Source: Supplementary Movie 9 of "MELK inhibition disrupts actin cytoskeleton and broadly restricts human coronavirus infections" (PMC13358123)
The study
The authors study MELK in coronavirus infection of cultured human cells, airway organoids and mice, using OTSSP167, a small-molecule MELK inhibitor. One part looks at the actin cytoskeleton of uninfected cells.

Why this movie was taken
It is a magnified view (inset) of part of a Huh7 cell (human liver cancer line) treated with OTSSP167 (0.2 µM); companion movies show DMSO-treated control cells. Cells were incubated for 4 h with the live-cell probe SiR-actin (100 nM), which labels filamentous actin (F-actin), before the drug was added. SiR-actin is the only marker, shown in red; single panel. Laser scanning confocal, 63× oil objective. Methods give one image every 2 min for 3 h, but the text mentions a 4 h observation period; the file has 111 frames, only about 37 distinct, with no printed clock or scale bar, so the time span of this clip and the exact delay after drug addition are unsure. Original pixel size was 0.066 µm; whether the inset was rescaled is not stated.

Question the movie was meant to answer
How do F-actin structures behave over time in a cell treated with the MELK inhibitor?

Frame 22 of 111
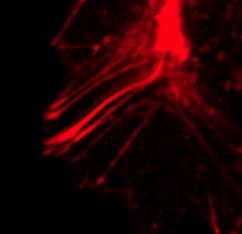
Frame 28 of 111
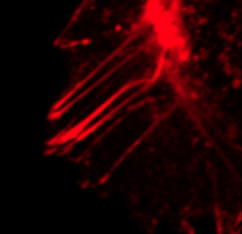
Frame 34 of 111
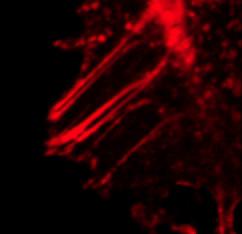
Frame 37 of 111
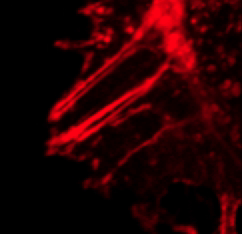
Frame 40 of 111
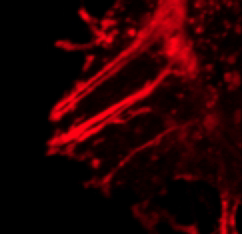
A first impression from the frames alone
Several distant structures fail in one short window, like a network-wide release. Seen: within about four distinct images, the actin edge beyond the hairpin breaks up and withdraws, the lower void opens, the last far fan fibres vanish, the saturated core turns patchy and then dims, and the strongest bundle's sharp bend relaxes to nearly straight. Before this, links failed one at a time. Afterwards change is slow. Inference: the network may have crossed a load threshold, so losing the last counter-pulling fibres relaxed the core and let the edges go together. A drop in myosin activity would also fit. Caution: fine detail looks crisper from about frame 37, so a focus step may sharpen the apparent coincidence, but it would not easily produce new retraction strands or a straightened bundle.

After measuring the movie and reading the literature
Drug-treated cells' actin network lets go quickly
In one field of liver cancer cells given a MELK inhibitor, a bent actin bundle straightened, the dense actin core began to fade and cell edges pulled back within minutes of each other about 45 minutes into imaging, in two of four cells in view, so breakage of the last local fibres is probably not the cause.

What cannot be tested comes first. The proposed cause, a load threshold crossed when the last fan fibres fail, needs laser cutting, traction or a myosin reporter. None exists, and there is one treated field. The tests that could be run mostly count against it.

Seen: the inset is a native-pixel crop of Movie 7, whose clock places frames 28-40 at 44-64 min. At 2-min resolution, four of five listed changes begin close together. The strongest bundle's bend sharpens to 47 degrees at 44 min and is 14 degrees by 50 min. The void opens from 44, the core dims from 42-46, and the margin, already receding slowly, speeds up about threefold at 47 min. No drift or sharpness step explains this.

The fifth item fails: fan-fibre contrast falls steadily from about 8 min and reaches its floor at 49 min, not before the other onsets. This removes the evidence for fan loss as trigger.

Across the field, 6 of 10 zones, in 2 of 4 cells, lose coverage with onset 42-50 min; four of these lie outside the inset. Strands with beaded tips appear there too. A change acting throughout these two cells is simpler than a local break. But the right cell's margins gain coverage and the far-left cell does not step. Zones were chosen after viewing. A blind grid scan gives events spread over 14-66 min, strongest near 14-22, with DMSO clustering as well, and similar counts of rapid-loss blocks, 52 versus 49. Whole-field coverage does not drop abruptly. So the inset coincidence is real, but a field-wide synchronous release is not established. By eye neither DMSO movie opened shows collapse to strands.

Mechanism remains inference: less contractile pull, weaker adhesion or severing. Inset signal stays level across the window, published intensity peaks near 60 min, and fractionation shows no F-actin fall at 1 h. Yet published filament length is already declining, so depolymerisation may contribute.

The paper states rapid aggregation then quick depolymerization, and its Fig. 4d stills at 40 and 60 min show before and after. The nearest other paper opened, on a Rho-kinase inhibitor with SiR-actin, reports similar fibre disassembly and retraction. New here is only the common onset near 45 min. OTSSP167 also hits other kinases, so MELK cannot be assigned.

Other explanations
1. Load-threshold cascade started by losing the last fan fibres: about 15%. For: inset onsets bunch within about 5 min, bend rises before release, and the affected cells are joined, so force could spread. Against: fan decline is smooth and its floor (49 min, 45.5-51) is not earlier than other onsets; 4 outside zones start at the same time. Decisive test (cutting) impossible here.
2. Separate local failures that coincide, with structures picked for timing: about 25%. For: blind scan is spread and DMSO-like; 4 of 10 zones do not join. Against: tight inset onsets.
3. Focus, drift, display or compression: about 5%. No step in drift or sharpness; bend angle is geometric; only some zones change. Bleaching or dye loss may add to later fading.
4. Bulk loss of F-actin as sole cause: cannot be excluded. Against: inset mean signal stays 33-39 units from 32 to 82 min (clipped, up to 1.7% of pixels); published intensity peaks near 60 min and fractionation shows no pellet fall at 1 h, P=0.68. For: published filament length falls in the inset from about 10 min and in the whole field from about 40 min.
Explanation 1 in 'best' and rival 4 overlap through local severing.

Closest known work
PMC13358123 (source, opened in passages): same cells; before/after stills and total curves, no structure-by-structure timing.
PMC7693753 (opened in passages; nearest other paper): netarsudil, a Rho-kinase inhibitor, on SiR-actin-labelled trabecular meshwork cells every 2 min. Same: stress-fibre disassembly, rounding, thin processes, retraction after tip cleavage, over about 120 min. Differs: cell type, drug, and no shared change point in passages read. Left as new: only the common onset at about 45 min of bundle straightening, core dimming and margin withdrawal in one field.
PMC4833387 (opened in passages): OTSSP167 inhibits Aurora B, BUB1 and Haspin, so MELK cannot be assigned; no actin time course in passages read.
PMC5007339, PMC4559901 (search abstracts only, not opened): cooperative actomyosin contraction in vitro; laser-cut single stress fibres.

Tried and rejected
Refocus: no sharpness step. Bundle sinuosity and chord deviation: noisy as the traced path switches; replaced by turning angle, overlays viewed for 32-66 min. Blind grid scans: not specific and DMSO-like; they count against unique synchrony. Whole-field coverage shows no abrupt drop in the drug field (0.39 through the window, slow fall later), nor in DMSO, so release is local to zones. Order of events: below time resolution. Limited PubMed Central searches found no direct report of OTSSP167 and contractility or of synchronous release.

